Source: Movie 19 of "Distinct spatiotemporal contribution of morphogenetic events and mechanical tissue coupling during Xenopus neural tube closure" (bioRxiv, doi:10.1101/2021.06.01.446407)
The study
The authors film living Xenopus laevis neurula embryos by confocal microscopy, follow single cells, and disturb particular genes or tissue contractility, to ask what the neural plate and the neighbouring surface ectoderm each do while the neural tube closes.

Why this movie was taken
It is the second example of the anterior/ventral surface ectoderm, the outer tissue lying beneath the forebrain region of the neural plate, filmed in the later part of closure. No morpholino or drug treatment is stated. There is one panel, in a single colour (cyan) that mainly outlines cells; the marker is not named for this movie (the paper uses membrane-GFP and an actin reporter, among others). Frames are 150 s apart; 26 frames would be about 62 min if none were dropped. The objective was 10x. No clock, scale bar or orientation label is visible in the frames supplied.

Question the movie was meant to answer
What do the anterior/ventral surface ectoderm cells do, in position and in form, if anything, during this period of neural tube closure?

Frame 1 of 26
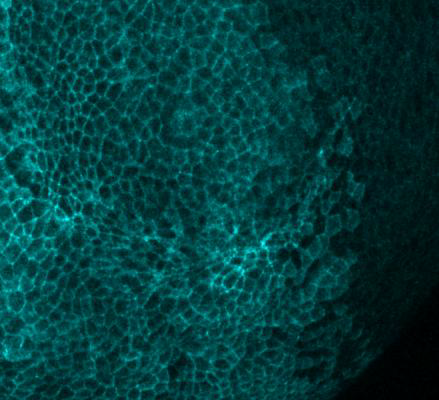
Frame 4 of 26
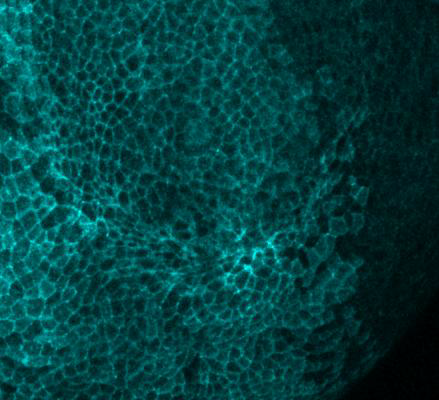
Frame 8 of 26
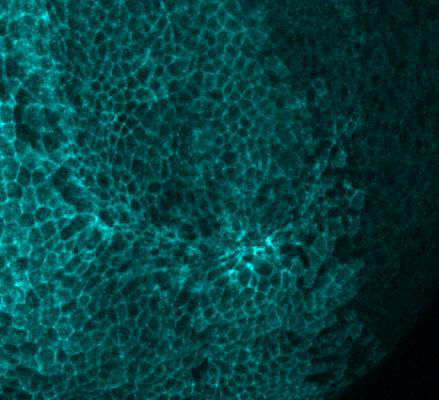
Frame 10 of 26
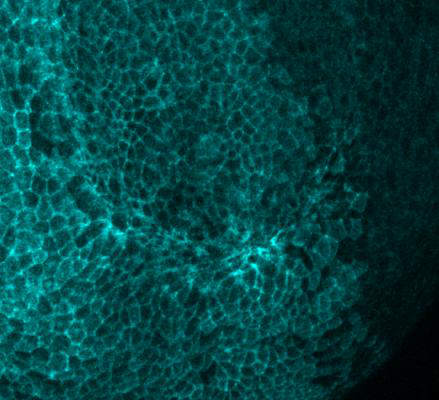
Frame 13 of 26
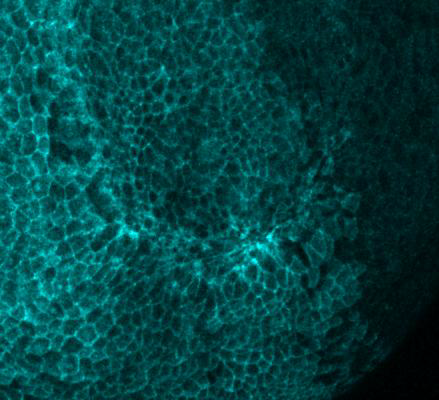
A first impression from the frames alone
Two parts of the same ectoderm follow the same plate differently: the lateral sheet is carried with little deformation, while the ventral part strains. Seen: lateral cells travel far and stay polygonal, and those beside the dark border patch are, if anything, longer along the border. Ventral cells next to the rim become slender and point at it. A plate pulling equally on a uniform passive sheet should draw out lateral cells toward the plate too. Inference: ventral ectoderm may be anchored or stiff farther down, while lateral ectoderm is freely supplied from outside the field, is softer, or moves partly on its own. This limits the summary's simple traction reading, because a freely supplied lateral sheet would also move without strain.

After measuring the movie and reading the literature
Ventral skin strains, lateral skin mostly rides along
As the front of the frog neural plate narrows, the skin just below its curved rim is squeezed sideways and drawn out toward it, while skin beside the plate moves far with little net change of shape; the shape of the closing opening predicts the direction of this difference but not its full size.

What could not be tested comes first: one untreated embryo contains no measure of force or stiffness, so anchoring, softness and self-movement remain untested, and neighbour exchanges were not followed.

The visible difference is real in this embryo. At the last frame 19 of 19 ventral cells near the rim are longer toward it than along it, against 13 of 39 lateral cells at equal distance; moving the hand-drawn border by 8 px does not change this. Between frames 14 and 26 lateral tissue near the border keeps its form (0.97/0.99), while ventral tissue narrows to 0.62-0.78 and lengthens 1.18-1.33 fold; over the whole film the middle ventral box reaches 0.51/1.79. Flow and patch matching agree, and artificially stretched images were largely recovered.

Several results temper this. Lateral cells at the border at the end were outside the field at the start, so the lateral finding covers about 30 minutes. Some small lateral patches do strain. Ventral cells are only modestly more slender (aspect ratio 1.63 against 1.39), and their elongation toward the rim does not increase after frame 14 at 35-65 px. In Movie 18 the shape contrast repeats (ventral 0.34, n=10; lateral 0.01, n=22) but is there from the start and does not clearly grow. In Movie 16 three of three lateral regions expand in projection (1.09-1.38 fold), part of which may be curvature.

Would a uniform passive sheet do this? A finite-strain model of one around a closing U-shaped slot gives ventral stretches near 0.75/1.3 and lateral stretch of 1.06-1.14 toward the border. Geometry therefore predicts the contrast without any stiffness difference, but about half of the ventral log strain is left over, and lateral cells lean slightly the other way from the prediction. The first reader's premise is thus partly right, a uniform sheet should draw lateral cells out a little, but over 30 minutes that is only 3-7%, close to the noise. The mechanical conclusion can be neither supported nor excluded.

Ventral tissue strain exceeds cell-shape change by more than the segmentation loss, which suggests, without showing, cell rearrangement.

The authors describe both halves: lateral ectoderm mirrors the plate and gains area, anterior ectoderm is stretched and elongated (Fig. 5; Supp. Fig. 3). Fig. 4 shows the shrinking anterior outline. New here are the side-by-side strain, the sideways narrowing, and the share that geometry explains. Mouse work in which elongated ectoderm shape did not reflect tension anisotropy is a further caution.

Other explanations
1) Ventral anchored or stiffer, lateral softer (first reader), about 0.15. For: both model misfits. Against: much of the contrast needs no stiffness difference; Movie 16 lateral sheet expands in projection; the AFM passages opened give no regional ectoderm comparison. Not tested.
2) Lateral sheet freely supplied or partly self-moving, about 0.15. For: near-zero strain with long travel; free-edge model strains laterally less (1.06-1.08) than fixed-edge (1.12-1.14). Against self-movement: source reports slowed SE after Shroom3 loss, SE drawn toward ATP-stimulated plate, non-migratory deep SE. Free supply is not excluded.
3) Ventral cells also rearrange, about 0.35, compatible with any of these. For: shape change below tissue strain after the recovery test. Against: late segmentation is poor, 11-22 cells per main ventral box, no neighbour exchange followed.
4) Curvature or projection as the whole cause, <0.1: assumed-sphere correction leaves the contrast; tissue rolling over the lateral fold could hide strain close to it.
5) Short lateral window, about 0.5 as a contributor: half of the modelled whole-closure stretch is 3-7%, near the noise; shape CIs are about +/-0.1.

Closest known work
Nearest: PMC9340557 (opened, passages), the published source. Same: anterior SE elongates, lateral SE moves medially. New here: strain measured in both regions with one method, ventral sideways narrowing, and a geometry model that accounts for part of it.
PMC11457508 (opened, passages): Xenopus AFM; non-neural ectoderm softer than plate; no ventral/lateral comparison there.
PMC10618430 (opened, passages): mouse spinal SE; tension differs by region, elongated shape not due to tension anisotropy, a warning against reading mechanics from shape.
PMC6069860 (opened, passages): mouse hindbrain neuropore; ectoderm cells gather at the closing point; different species and mechanism.
PMC8126771 (opened, passages): mouse hindbrain gap geometry governs closure asymmetry; not strain of outlying ectoderm.
PMC5106510, PMC7008250: search abstracts only.

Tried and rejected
Circle fit to embryo edge failed (R 66 px), discarded; radius is assumed. Small-strain elastic model underpredicts ventral strain severely; finite version still short. Movie 18 tissue strain: ventral area 0.31-0.53 and left tracks fail at the fold, so only cell shapes used; its right-hand lateral tracks shrink (area 0.81-0.85, residual about 4 px), not relied on. Movie 16 strain is projected, annotation-masked, uncorrected for curvature. Movie 7 too coarse for cell shape. Not run: morphant controls, neighbour-exchange tracking.

